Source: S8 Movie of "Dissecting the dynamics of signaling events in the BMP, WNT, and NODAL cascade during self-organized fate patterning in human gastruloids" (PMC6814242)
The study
The authors grow human embryonic stem cells in disc-shaped micropatterned colonies, treat them with BMP4 as an in vitro model of gastrulation, and study signalling activity and cell fate across the colony.

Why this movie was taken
It is the cell-tracking experiment, made to assess cell movement as a possible contributor to changes in where signalling is active. RUES2 cells carrying a nuclear VENUS-H2B fusion (green) were mixed about 1:100 with unlabelled ESI017 cells, so that individual nuclei can be followed; green marks the labelled line, not a fate or a signal. Single panel: green over bright field, one colony, nominal diameter 800 µm. All cells received 50 ng/ml BMP4. Laser scanning confocal, 10X objective, 5–8 z-slices every 10 min, from 20 to 47.5 h after BMP4. No clock or scale bar is printed. The dark, blurred marks resembling numbers and arrows are not explained in the paper.

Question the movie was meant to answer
Do individual cells move or divide during this period, how far and in which direction, and does this differ with position in the colony?

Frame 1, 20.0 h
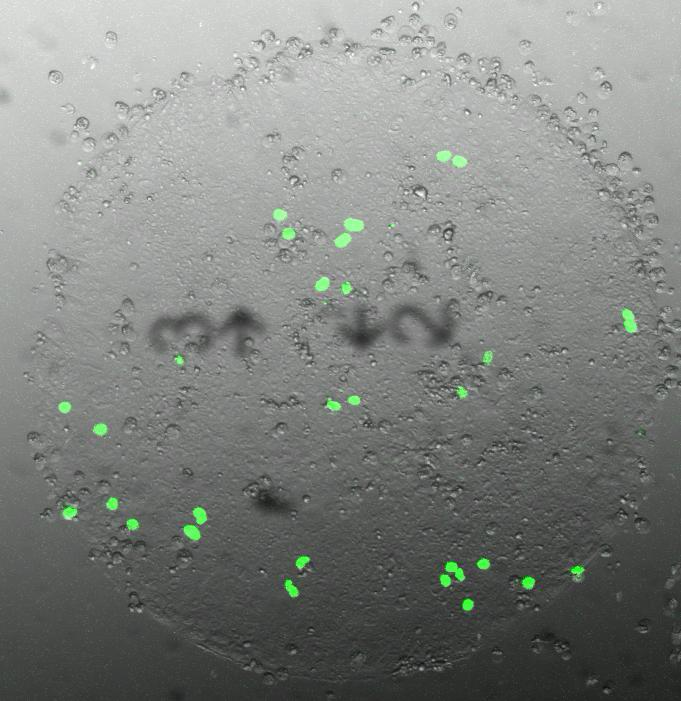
The colony is a confined sheet of human pluripotent cells that BMP4 is turning into a flat model of gastrulation. In work on this system, BMP4 triggers WNT, which in turn triggers NODAL (PMC6234031). BMP response becomes restricted to the border by the inhibitor NOGGIN and by receptors that are less accessible away from the edge, while WNT and NODAL activity spreads inward. Concentric fates follow: extraembryonic-like cells outside, a primitive-streak-like mesendoderm ring, and a centre that is ectoderm-like or still pluripotent, depending on the medium (PMC9106331). An inward-moving signal could pass between stationary cells or be carried by migrating ones. The rare VENUS-H2B nuclei test this; they report position and division, not fate.

At 20 h the cells already form a continuous, nearly circular sheet, with individual borders hard to resolve. Roughly thirty labelled nuclei are scattered from near the rim to the interior. Many sit in close pairs or small groups, more than a 1:100 random mix should give, so these are probably sisters that divided earlier and have stayed close. A few small, ragged labelled bodies may be dying cells. Rounded cells, probably shed or dying, collect along the rim and on the sheet. One frame cannot show movement, so these positions are the baseline for each lineage.

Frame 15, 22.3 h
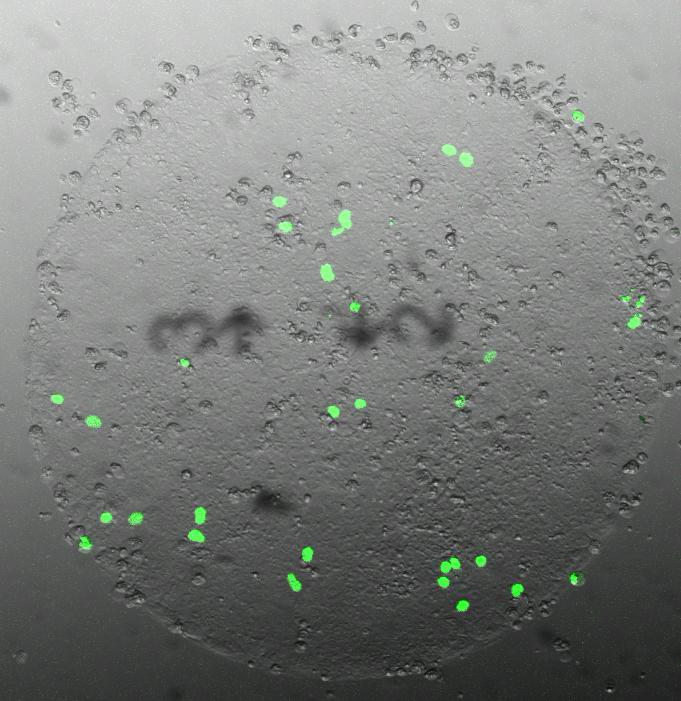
The epithelial cells are jostling locally rather than streaming across the colony. Taking the sheet as 800 µm wide, most intact VENUS-H2B nuclei moved roughly 5-20 µm in 2.3 h, about one nuclear length. They share no inward direction: two near the left edge shift slightly outward together, while likely sister pairs turn around each other or reshuffle but remain neighbours. Crowding and nuclear movement within a cohesive sheet could explain this. No division is complete, but one upper-centre nucleus flattens into a short bar beside its larger neighbour by 22.2-22.3 h, probably a metaphase plate.

Cell death is clearer. Near the right rim, one of two paired nuclei turns ragged at 21.7 h and breaks into scattered pieces by 22.0-22.3 h, probably apoptosis, while its partner stays compact. The largest displacements belong to cells that look damaged or detached: a ragged labelled body slides about 40 µm along the lower-left rim, and a rounded labelled cell appears outside the upper-right edge, drifts, then lodges among shed cells. Neither is evidence of migration within the epithelium.

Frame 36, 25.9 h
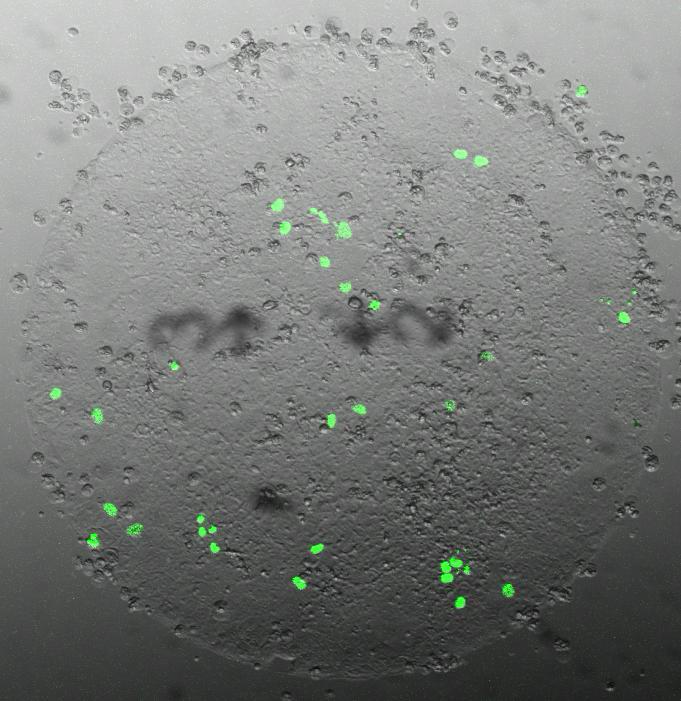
The labelled lineages are now growing by division while their members stay local. In the upper centre, the nucleus that had flattened into a bar is two by 22.9 h, and a neighbour below it condenses by 23.0 h and is two by 23.4 h; that second pair is about 40 µm apart by 25.9 h. In the lower-left pair, one cell divides around 24.0-24.7 h and the other by 25.9 h, giving a tight group of four. Such close timing supports the idea that the pair were sisters sharing a cell-cycle phase.

Most other intact nuclei shift only about 5-20 µm in 3.6 h, in mixed directions, so daughter separation accounts for some of the largest steps. I see no inward stream that could carry a signalling domain.

Death continues: in the lower-right cluster, one nucleus fragments by 25.4 h, probably by apoptosis, while its neighbours stay compact. The upper-centre daughters born at 22.9 h become misshapen and lobed by 25.7-25.9 h, so they may be dying only about 3 h after mitosis. A labelled cell at the lower-right rim floats away.

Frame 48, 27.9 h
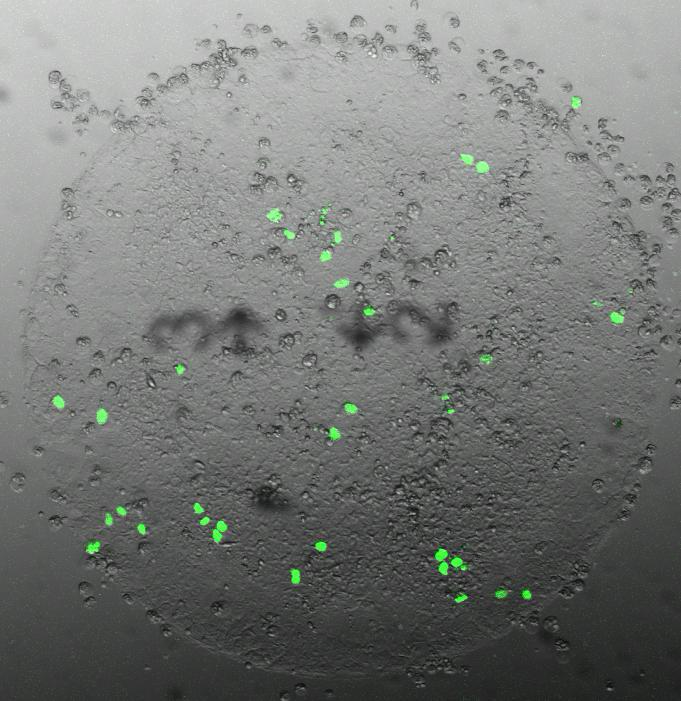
Proliferation now dominates, and the new daughters stay within a few cell widths of their birthplace. Beside the lower-right rim, one VENUS-H2B nucleus condenses around 26.4 h and is two by 26.7 h; its daughters are roughly 30 µm apart at 27.9 h. A lower-left nucleus splits around 27.5 h, and a dim one right of centre narrows into a bar, then separates into two small bodies by 27.9 h, probably late mitosis. Another lower-right nucleus has just become a thin bar, probably a metaphase plate. Divisions thus occur both near the rim and further inside.

The lower-left group of four spreads slightly but stays together as its nuclei enlarge, as expected when chromatin decondenses after mitosis. Several peripheral nuclei move inward, but mostly by 10 µm or less, so this is at most a weak bias on local jostling, not an inward stream.

In the upper centre, the misshapen sisters born near 22.9 h break into scattered specks by 26.2 h and no intact nucleus is left in their place. Probable apoptosis has therefore removed this pair within about 3.5 h of mitosis.

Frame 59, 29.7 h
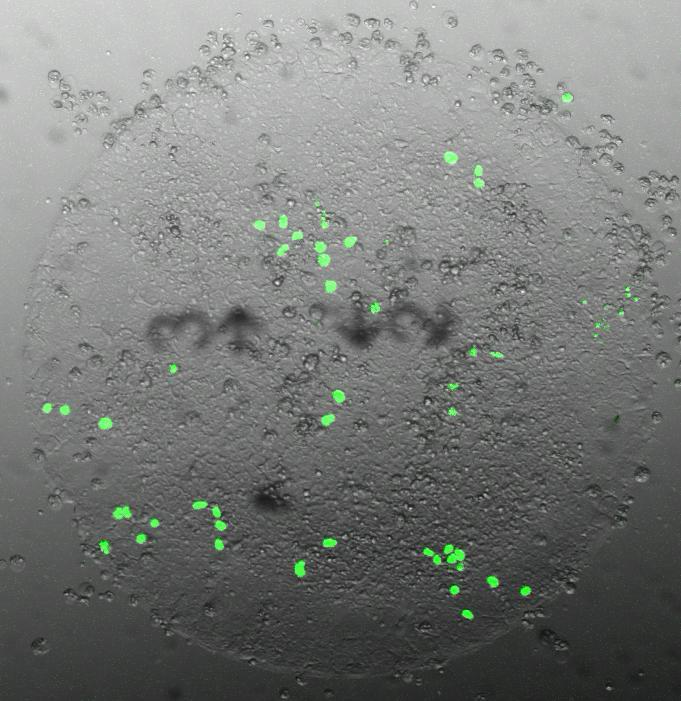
A burst of mitosis enlarges the labelled lineages, with about ten divisions in 1.8 h, from the left border to the interior. The lower-right metaphase plate splits by 28.2 h along an axis roughly perpendicular to the bar, confirming the earlier reading; its daughters end about 35 µm apart. Two neighbouring upper-centre nuclei divide by 28.4 h and a third beside them by 28.7 h, and the lower-right trio becomes five by 29.4 h, again suggesting shared cell-cycle timing among relatives. The third upper-centre nucleus looked ragged before it narrowed to a bar, and a dim dividing nucleus right of centre also looked ragged, so ragged outline alone can mean condensing chromatin rather than death.

Daughters separate by 20-40 µm but stay local, and the lower-left pair born near 27.5 h comes back into contact. The two central nuclei shift about 15-20 µm together, probably carried by surrounding cells. Still no inward stream appears.

The right-rim survivor breaks into scattered specks by 28.6 h, probably apoptosis, so it outlived its partner by only about 6 h.

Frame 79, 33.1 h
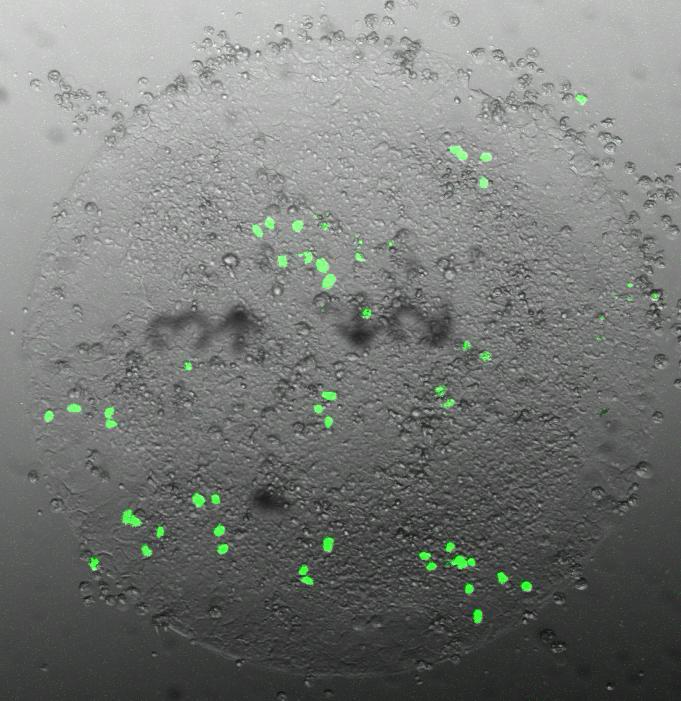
The mitotic burst has waned: I can make out five divisions in 3.4 h, all finished by 31.4 h, against about ten in the previous 1.8 h. A small set of partly synchronised lineages would give such clustering, so it need not mean that the whole colony has slowed. The lower-centre nucleus divides by 30.2 h, the inner left-border and upper-right nuclei by 30.9 h, one member of the lower-right cluster by 31.2 h, and the lower of the central pair by 31.4 h. The lower-right division makes that group six and means all three founders there have now divided within about 3 h. Daughters remain touching or within about 20 µm at 33.1 h, so division does not launch them across the sheet.

The lower-left four spread into two pairs, still neighbours. Most intact nuclei move 20 µm or less, in mixed directions. The ragged nucleus at the lower-left rim shifts about 25 µm outward, opposite to the inward-moving signals.

In the upper centre, a nucleus intact at 31.4 h breaks into specks by 31.9 h, probably apoptosis. At the right rim, the earlier fragments become fewer, perhaps cleared or shed.

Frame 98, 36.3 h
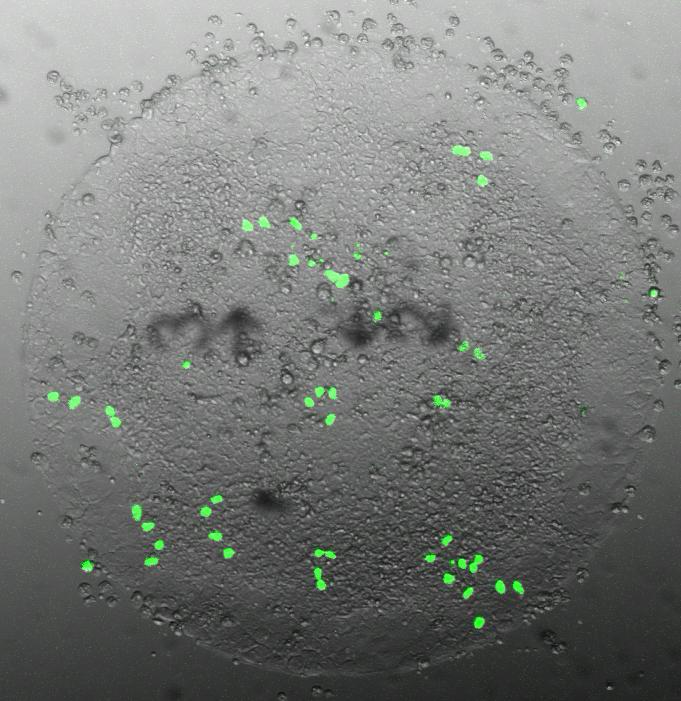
The labelled lineages keep growing slowly while the sheet loosens sisters from one another, so cells still exchange neighbours rather than travel. I can make out two clear divisions in 3.2 h: the lower-centre nucleus lines up as a thin bar, probably a metaphase plate, at 33.6 h and is two by 34.1 h, and one of the central trio divides by 35.3 h, making four. Both sets of daughters stay within about 20 µm.

The lower-left four, at about 10-12 h old, now form a loose chain as the touching pair parts to roughly 25 µm. A neighbouring pair turns around itself. The outermost left-border nucleus shifts about 25 µm, mostly along the rim, and others move outward or sideways, so still no inward stream appears. Small neighbouring groups shift together, probably carried by their epithelial contacts.

At the tissue scale, the interior has become coarsely granular in bright field while a border zone stays smooth, so a flatter margin is separating from a probably thicker or more crowded interior.

In the upper centre, a ragged nucleus is reduced to small bodies, probably another apoptosis.

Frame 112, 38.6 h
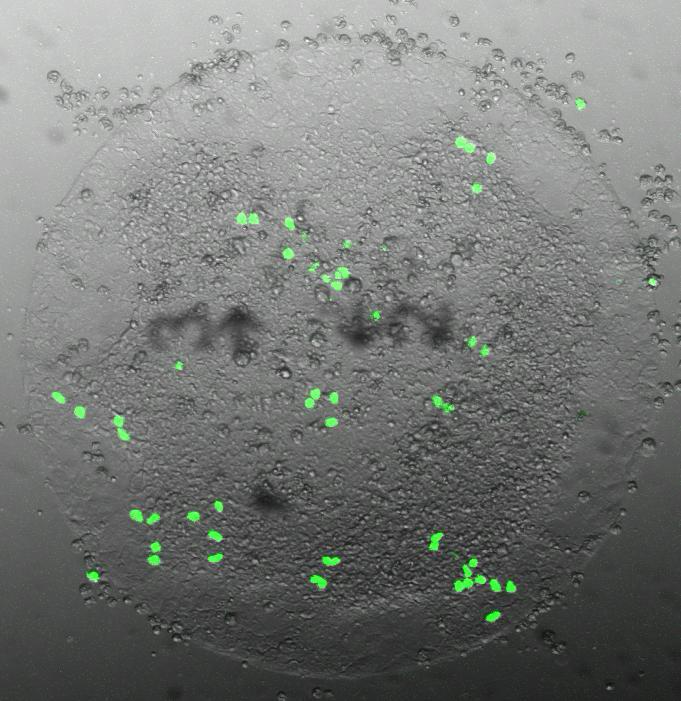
The labelled lineages now mainly rearrange within the sheet, and the loosening of relatives proves reversible. In the lower-right cluster, two VENUS-H2B nuclei about 30 µm apart approach until they touch, while the five beside them pack closer together. The lower-left chain regroups into two pairs, and both lower-centre pairs turn while staying in contact. Changing tension and crowding among unlabelled neighbours could push relatives apart and bring them back together; selective adhesion between sisters is possible but untested here.

Division continues in one upper-centre pair. One partner narrows to a bar at 36.6-36.8 h and is two by 36.9 h; the other forms a bar at 38.3-38.4 h and is splitting across it by 38.6 h, making a compact group of four. The 1.7 h gap suggests loosely matched cell cycles. The four left-border nuclei shift about 7-20 µm together, mostly along the rim with a slight inward part, as if carried by one patch of epithelium. Nearby lower-left nuclei move outward by roughly 15 µm, so there is still no colony-wide inward stream. A labelled fragment in the lower-right cluster fades, consistent with clearance of a dead cell.

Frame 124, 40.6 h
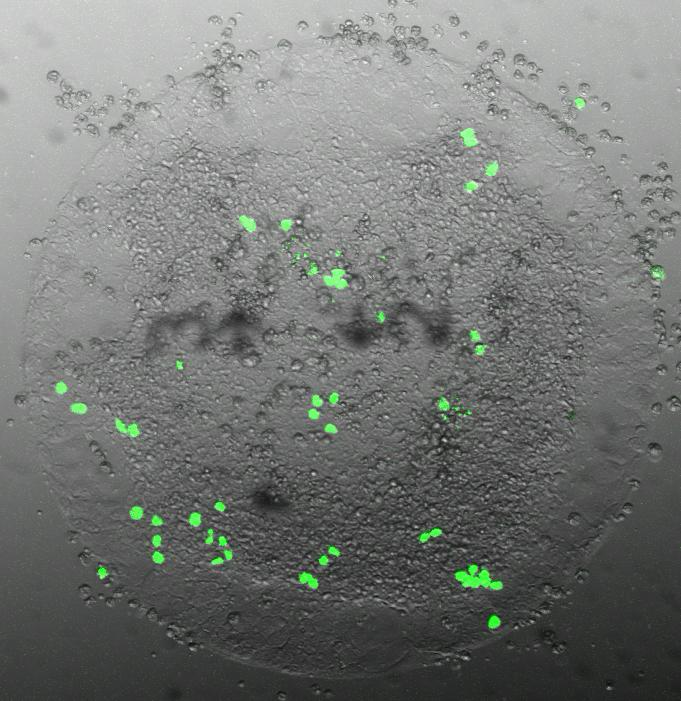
Division continues among related cells, now at the lower left: two neighbouring VENUS-H2B nuclei become four, the first splitting by about 39.3 h and the second by about 40.3 h. The daughters stay within roughly 20 µm of each other. The hour between the splits suggests sisters whose cell cycles are still loosely matched, as in the upper-centre pair that divided just before.

Death continues in the interior. An upper-centre nucleus that looked intact turns ragged around 39.6 h and breaks into specks by 40.3 h. Right of centre, one of two ragged neighbours fragments by 40.3 h while the other holds together; both losses are probably apoptosis.

The lower-right seven pack tighter, with the outermost nucleus moving about 20 µm toward the others, while one lower-centre pair parts to about 15 µm. Left-border nuclei shift about 5-15 µm, partly along the rim. Local crowding and pulling by unlabelled neighbours would explain these opposing movements; still no inward stream appears.

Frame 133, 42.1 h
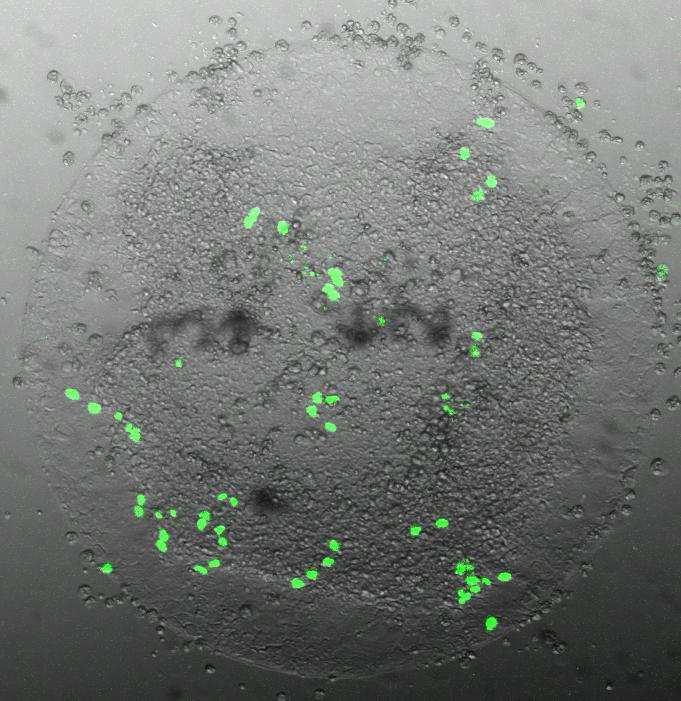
Mitosis picks up again, in about five divisions, mostly at the lower left. Two nuclei there have split by 41.1 h, a third has become two small bodies by 42.1 h, and one of the inner left-border pair divides at about the same time. Right of centre, the ragged survivor beside the dead cell narrows to a bar at 41.5-41.6 h and is two by 41.8 h, along an axis perpendicular to the bar. It was therefore probably condensing for mitosis rather than following its neighbour into apoptosis.

The sheet also loosens relatives: the touching upper-right pair, probably sisters, parts to nearly 50 µm, one moving toward the rim and one inward, while another pair opens to about 35 µm. The packed lower-right cluster spreads, and one member breaks into specks from about 41.1 h, probably dying.

The sheet as a whole draws in slightly: tracked nuclei shift inward by a median of about 5 µm, with the outer left-border nuclei moving about 15-20 µm, while a shed cell outside the colony stays put. Only the upper-right mover clearly goes outward. A weak contraction of the crowded interior could do this, but the steps are about a cell width or less, not an inward stream.

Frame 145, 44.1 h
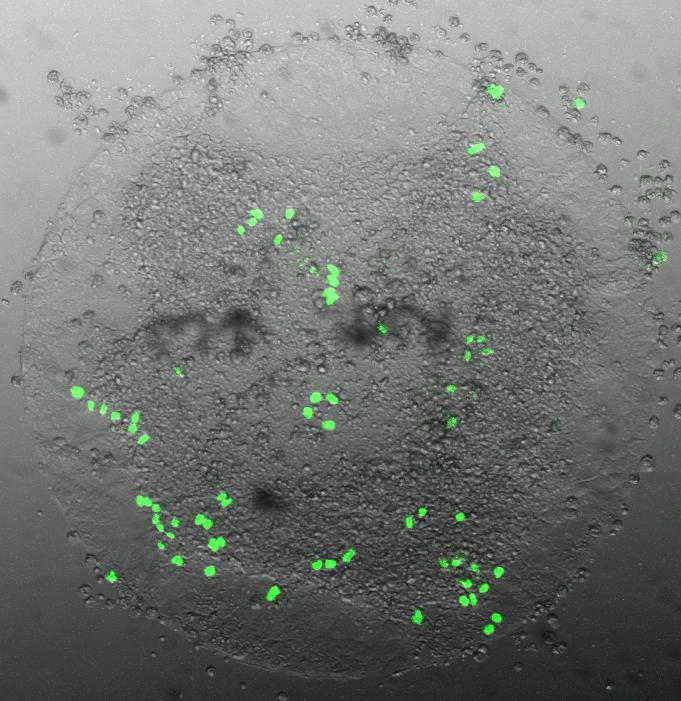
A new behaviour joins proliferation: individual cells near the margin now travel, while the interior still only jostles. Beside the lower-right cluster, one intact VENUS-H2B nucleus leaves its relatives and moves about 60 µm along the margin, mostly between 42.5 and 43.5 h, becoming ragged by 44.1 h. The outermost lower-centre nucleus moves roughly 35 µm outward and along the margin as its three neighbours shift inward. An upper-right nucleus shifts about 40 µm outward to lie among shed cells, so it may be detaching. Looser contacts in the flatter border zone could allow this movement. None of the three travels inward, so they do not carry signalling toward the centre.

About nine divisions occur, both at the rim and inside. The two neighbours right of centre split by 42.8 and 43.5 h, and two upper-centre nuclei also divide. Most daughters stay within 20-35 µm, though one lower pair reaches nearly 50 µm.

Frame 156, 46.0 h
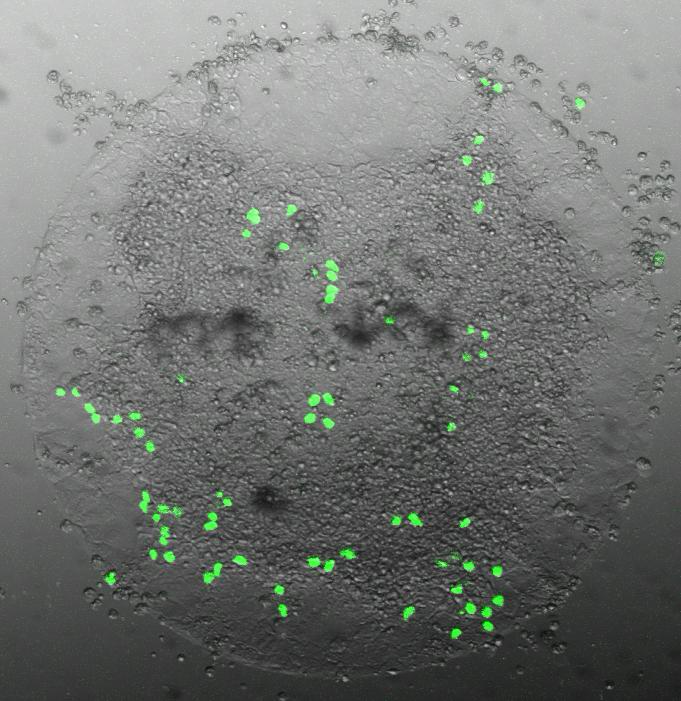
Cells at the margin travel and also keep dividing, so the moving cells reported last time are not simply dying. The lower-centre VENUS-H2B nucleus that moved outward flattens into a bar at 45.2 h and splits perpendicular to it by 45.3 h; its daughters are about 25 µm apart at 46.0 h. I suggested that the upper-right nucleus among shed cells was detaching, but it becomes two compact bodies by 45.7 h, more like division. The outermost left-border nucleus and a second upper-right one also become two by then, and a lower interior nucleus by 44.5 h.

In the lower-right cluster, one member moves about 40 µm outward between 44.5 and 45.3 h, while the earlier traveller stays intact nearby, so its ragged outline did not mean death. A lower-left nucleus shifts about 30 µm along the margin. Other cluster members dim into specks, probably apoptosis. The central four stay almost still: mobility differs by position, without an inward stream.

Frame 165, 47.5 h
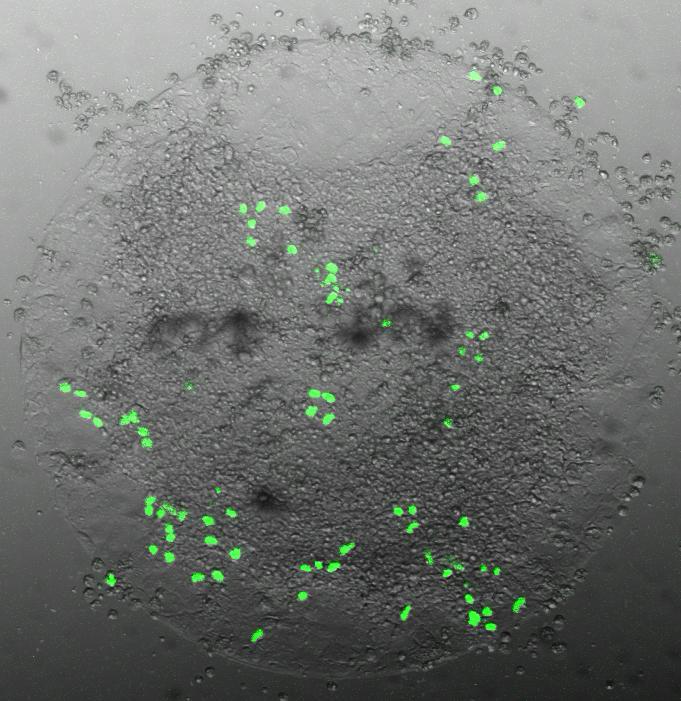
The marginal zone stays mobile while the interior holds its lineages together. The two lower-centre sisters born at 45.3 h part from about 27 to nearly 80 µm: one moves roughly 45 µm outward and along the margin, the other about 30 µm the opposite way. The upper-right pair among shed cells opens to about 35 µm, supporting the division reading. Another upper-right pair parts to about 70 µm, mostly along the rim. In the lower-right cluster, the earlier outward mover returns about 30 µm to touch its neighbours, so these excursions can reverse. The central four shift only about 10 µm.

Three divisions span the same zones: an upper-centre nucleus becomes two by 46.7 h, a lower-centre one by 47.0 h, and a lower-right one forms a bar, then splits by 47.5 h. In the central column, a nucleus breaks into specks, probably apoptosis.

Across the movie, few labelled cells travel far and none stream inward. Migration therefore seems an unlikely carrier for the inward-moving signals, which more probably pass between cells, though these nuclei cannot show signalling directly.

